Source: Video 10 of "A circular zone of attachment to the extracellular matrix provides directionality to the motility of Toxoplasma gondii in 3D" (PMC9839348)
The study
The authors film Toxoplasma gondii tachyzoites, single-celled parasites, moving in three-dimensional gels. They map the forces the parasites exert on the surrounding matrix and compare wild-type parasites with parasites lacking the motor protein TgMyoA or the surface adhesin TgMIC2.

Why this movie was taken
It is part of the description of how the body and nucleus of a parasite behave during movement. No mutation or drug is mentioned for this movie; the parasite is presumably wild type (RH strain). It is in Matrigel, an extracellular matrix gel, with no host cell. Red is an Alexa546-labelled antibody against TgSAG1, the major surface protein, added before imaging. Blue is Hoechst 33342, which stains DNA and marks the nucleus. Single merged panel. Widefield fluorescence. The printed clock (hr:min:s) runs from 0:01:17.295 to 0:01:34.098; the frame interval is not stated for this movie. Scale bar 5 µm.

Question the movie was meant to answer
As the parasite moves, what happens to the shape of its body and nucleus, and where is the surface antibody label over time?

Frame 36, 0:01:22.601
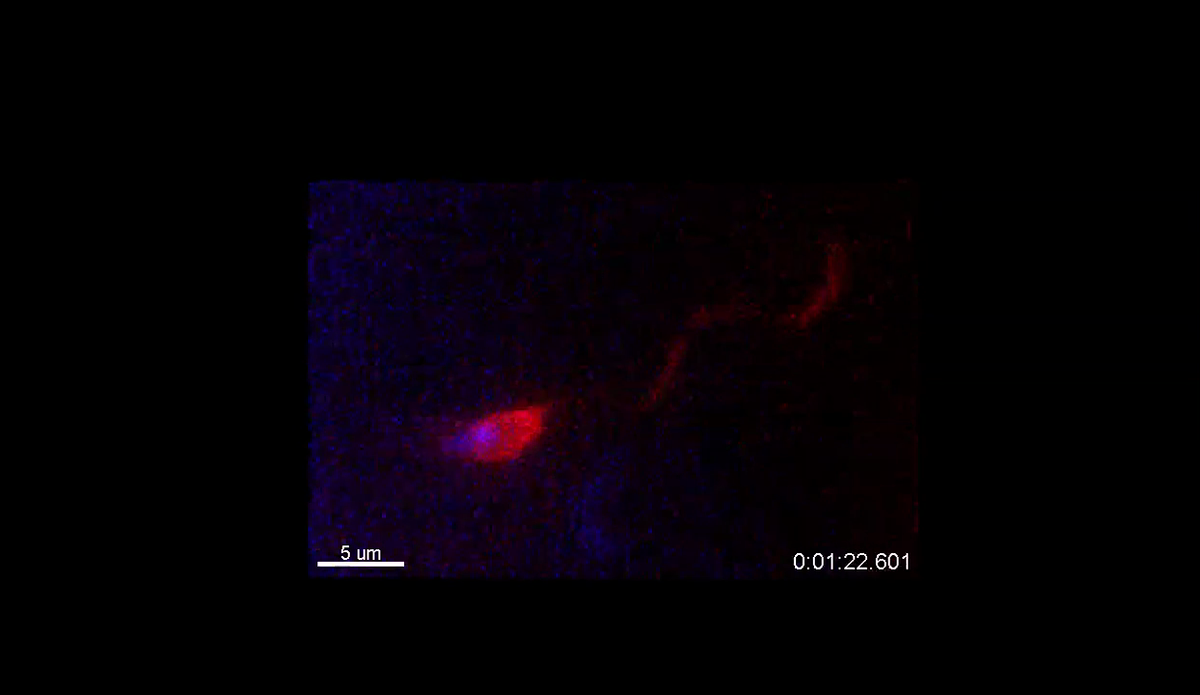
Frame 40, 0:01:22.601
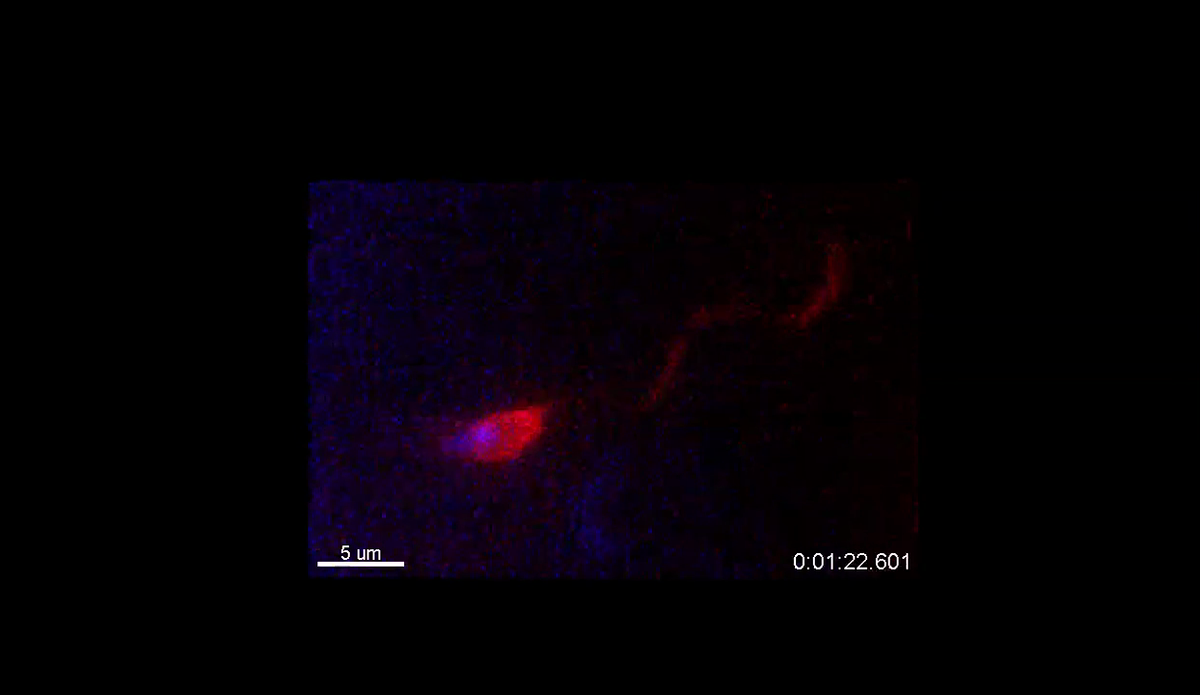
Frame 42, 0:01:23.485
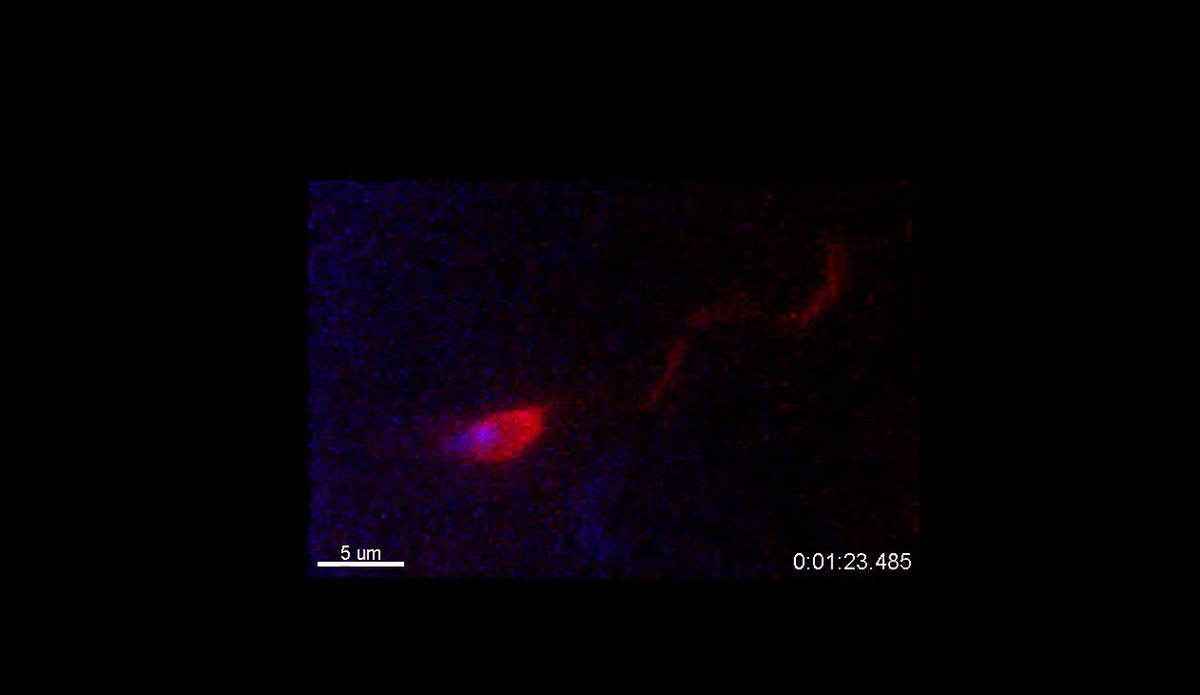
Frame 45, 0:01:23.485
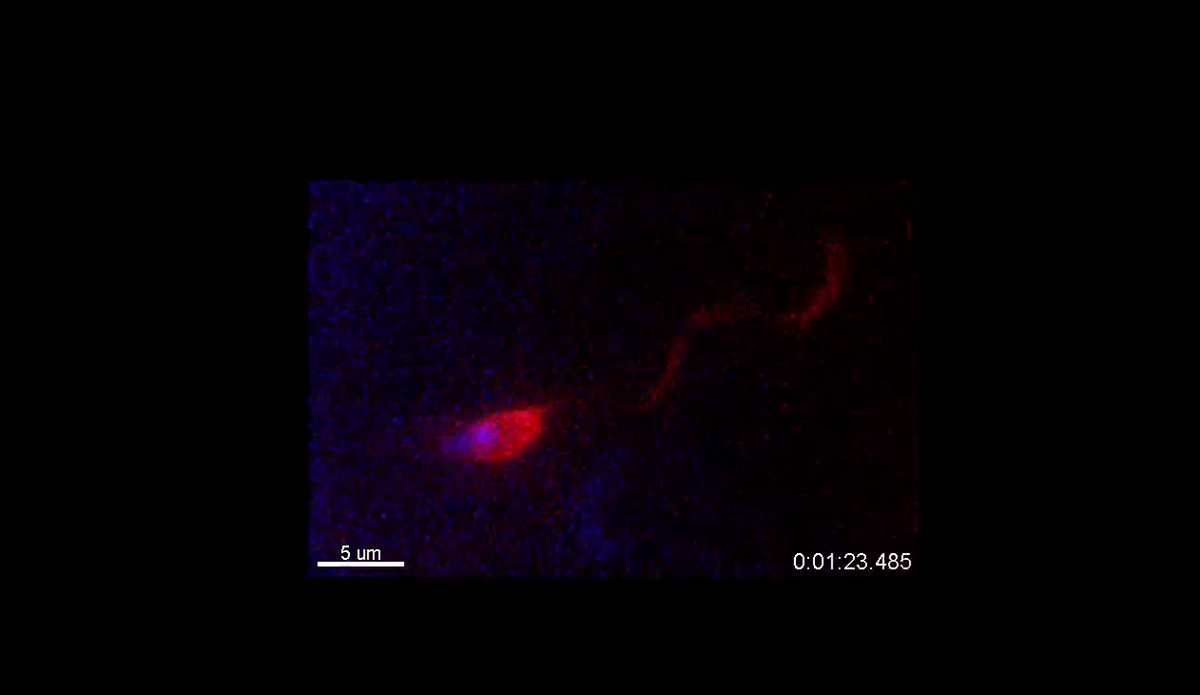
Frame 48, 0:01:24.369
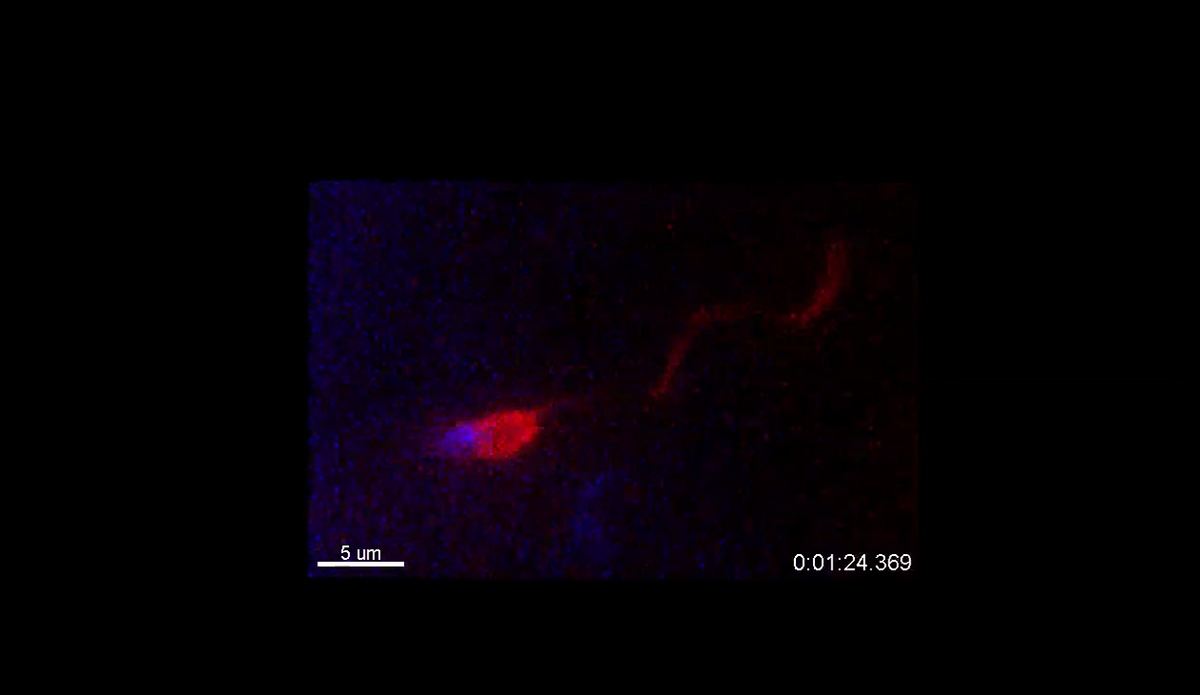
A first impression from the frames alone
The front edge of the strong surface label stays at one place in the gel while the nucleus moves ahead of it and the rear closes on it. Seen: from 0:01:22.6 the front limit of the strong label barely moves in the gel (within about 0.4 µm in the notes). The nucleus goes from overlapping the label to lying ahead of it, and the labelled zone shortens from the rear. From frame 72 a dimmer band separates nucleus and cap. A boundary fixed in the matrix rather than in the cell is expected if the body passes through a stationary ring of attachment, or a narrow pore, that holds back antibody-bound surface protein. TgSAG1 has no direct motor link, so holding it back would need a barrier, membrane flow or drag. Inference: this could be an extracellular counterpart of the moving junction formed during host-cell entry, made without a host cell. No waist is resolved, and focus or roll could contribute.

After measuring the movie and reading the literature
Parasite sheds surface antibody while passing a fixed point
In one filmed parasite, the front edge of the bright antibody coat stays at nearly one spot in the gel while the nucleus moves past it and the rear closes in, which the authors already report as antibody being swept back at a ring-like constriction.

Three tests that would prove a ring at the label edge are missing or failed in this movie: there is no gel marker, no labelled knockout or membrane-dye control, and no waist is robustly resolved. A relative-width measure suggested one, beside the edge in 5 of 11 images, but constant-intensity outlines did not support it.

What is seen: in one of one Toxoplasma tachyzoite labelled with antibody against its surface protein SAG1, the bright part of the label has a front edge that stands still in the gel. The file holds only about 11 distinct images. With drift corrected from the deposited trail (at most about 0.19 µm), the 60% edge stays within 0.34 µm, and the 50% edge within 0.61 µm, in all eight distinct images from frame 42 to 117. The rear advances 1.71 µm and the dim front 1.76 µm; the nucleus advances about 2 µm and passes the edge. In frames 6-42 the same edge moves 1.18 µm with the body, so the standstill is not a blind spot. The bright area shrinks from about 11 to 7 µm² while the whole outline keeps its area.

Against a simple fixed boundary: contours at 20-40% of peak keep advancing with the cell, the steepest gradient drifts rearward by up to about 0.75 µm, and the nucleus, narrow in one image (ratio 0.48), is again fairly narrow (0.58) when clear of the edge.

The best explanation, that the cell passes through a gel-anchored constriction which keeps antibody-bound SAG1 behind, therefore rests mainly on the paper. By eye, a deep waist appears in 2 of 2 wild-type brightfield movies and 0 of 2 knockout movies. The paper reports constrictions in 99 of 99 wild-type parasites, stationary in the matrix, with gel pulled toward them, and none in moving knockouts. How SAG1 is held back is untested; a passive pore or matched membrane flow is not excluded by this movie.

The paper already reports the finding. Figure 5-figure supplement 2 is this movie, titled as antibody depletion anterior to the constriction with shedding. The text describes sweeping at the constriction and draws the same analogy to the moving junction. Related papers describe anti-SAG1 capping, nuclear squeezing during invasion and coat shedding by malaria sporozoites. What is left is one numerical edge trace from one cell. The observation is real, the interpretation is the authors' own, and novelty is very low.

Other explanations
1) Passive narrow gel pore (about 10%): would also give a fixed edge and this movie cannot exclude it. Against, from the paper: inward matrix pulling and regular apical formation; it argues against the pore view of Munera Lopez et al. 2022.
2) Rearward membrane flow/antibody capping without a ring (about 7% as sole cause; may contribute): anti-SAG1 caps and trails are known. A flow matched to forward speed would mimic a fixed edge. The low-level label advancing with the body while only the bright edge stays and the lack of a robust waist leave it open. Against as sole cause: the paper places the constriction at this edge in this parasite.
3) Focus or roll (about 3% as sole cause): the projected axis turns from -32 to +8 degrees and total label falls from 515 to 411 units. The legend says the nucleus stays in focus.
4) Repeated frames, drift, saturation: duplicates only cut sampling, drift is at most 0.19 µm, saturation negligible. Rejected.

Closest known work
Nearest: PMC9839348 (source, opened): same movie, observation, interpretation and invasion analogy. Left as new: only a numerical edge trace from one parasite.
PMC6611640 (passages read): anti-SAG1 caps at the basal pole and in trails; no gel-fixed edge in the passages read.
PMC6893294 (passages read): nucleus squeezed at the host-cell junction, SAG1 staining the part still outside; needs a host cell.
PMC10468621 (passages read): malaria sporozoites shed antibody-bound coat rearward; no constriction in the passages read.
Dubremetz et al. 1985 and Munera Lopez et al. 2022: not opened, known only as cited in the source paper.

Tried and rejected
Withdrawn: my earlier claim of a measurable shallow waist. Constant-intensity outlines along the body axis do not support it. The nuclear positions of a check (frames 18-117) were the scale-bar text and were replaced by a check. The axis-profile half-maximum at frame 117 is ambiguous, so a threshold sweep was used. Drift, saturation and duplicate frames rejected as causes. Literature searches gave nothing closer than the source paper.

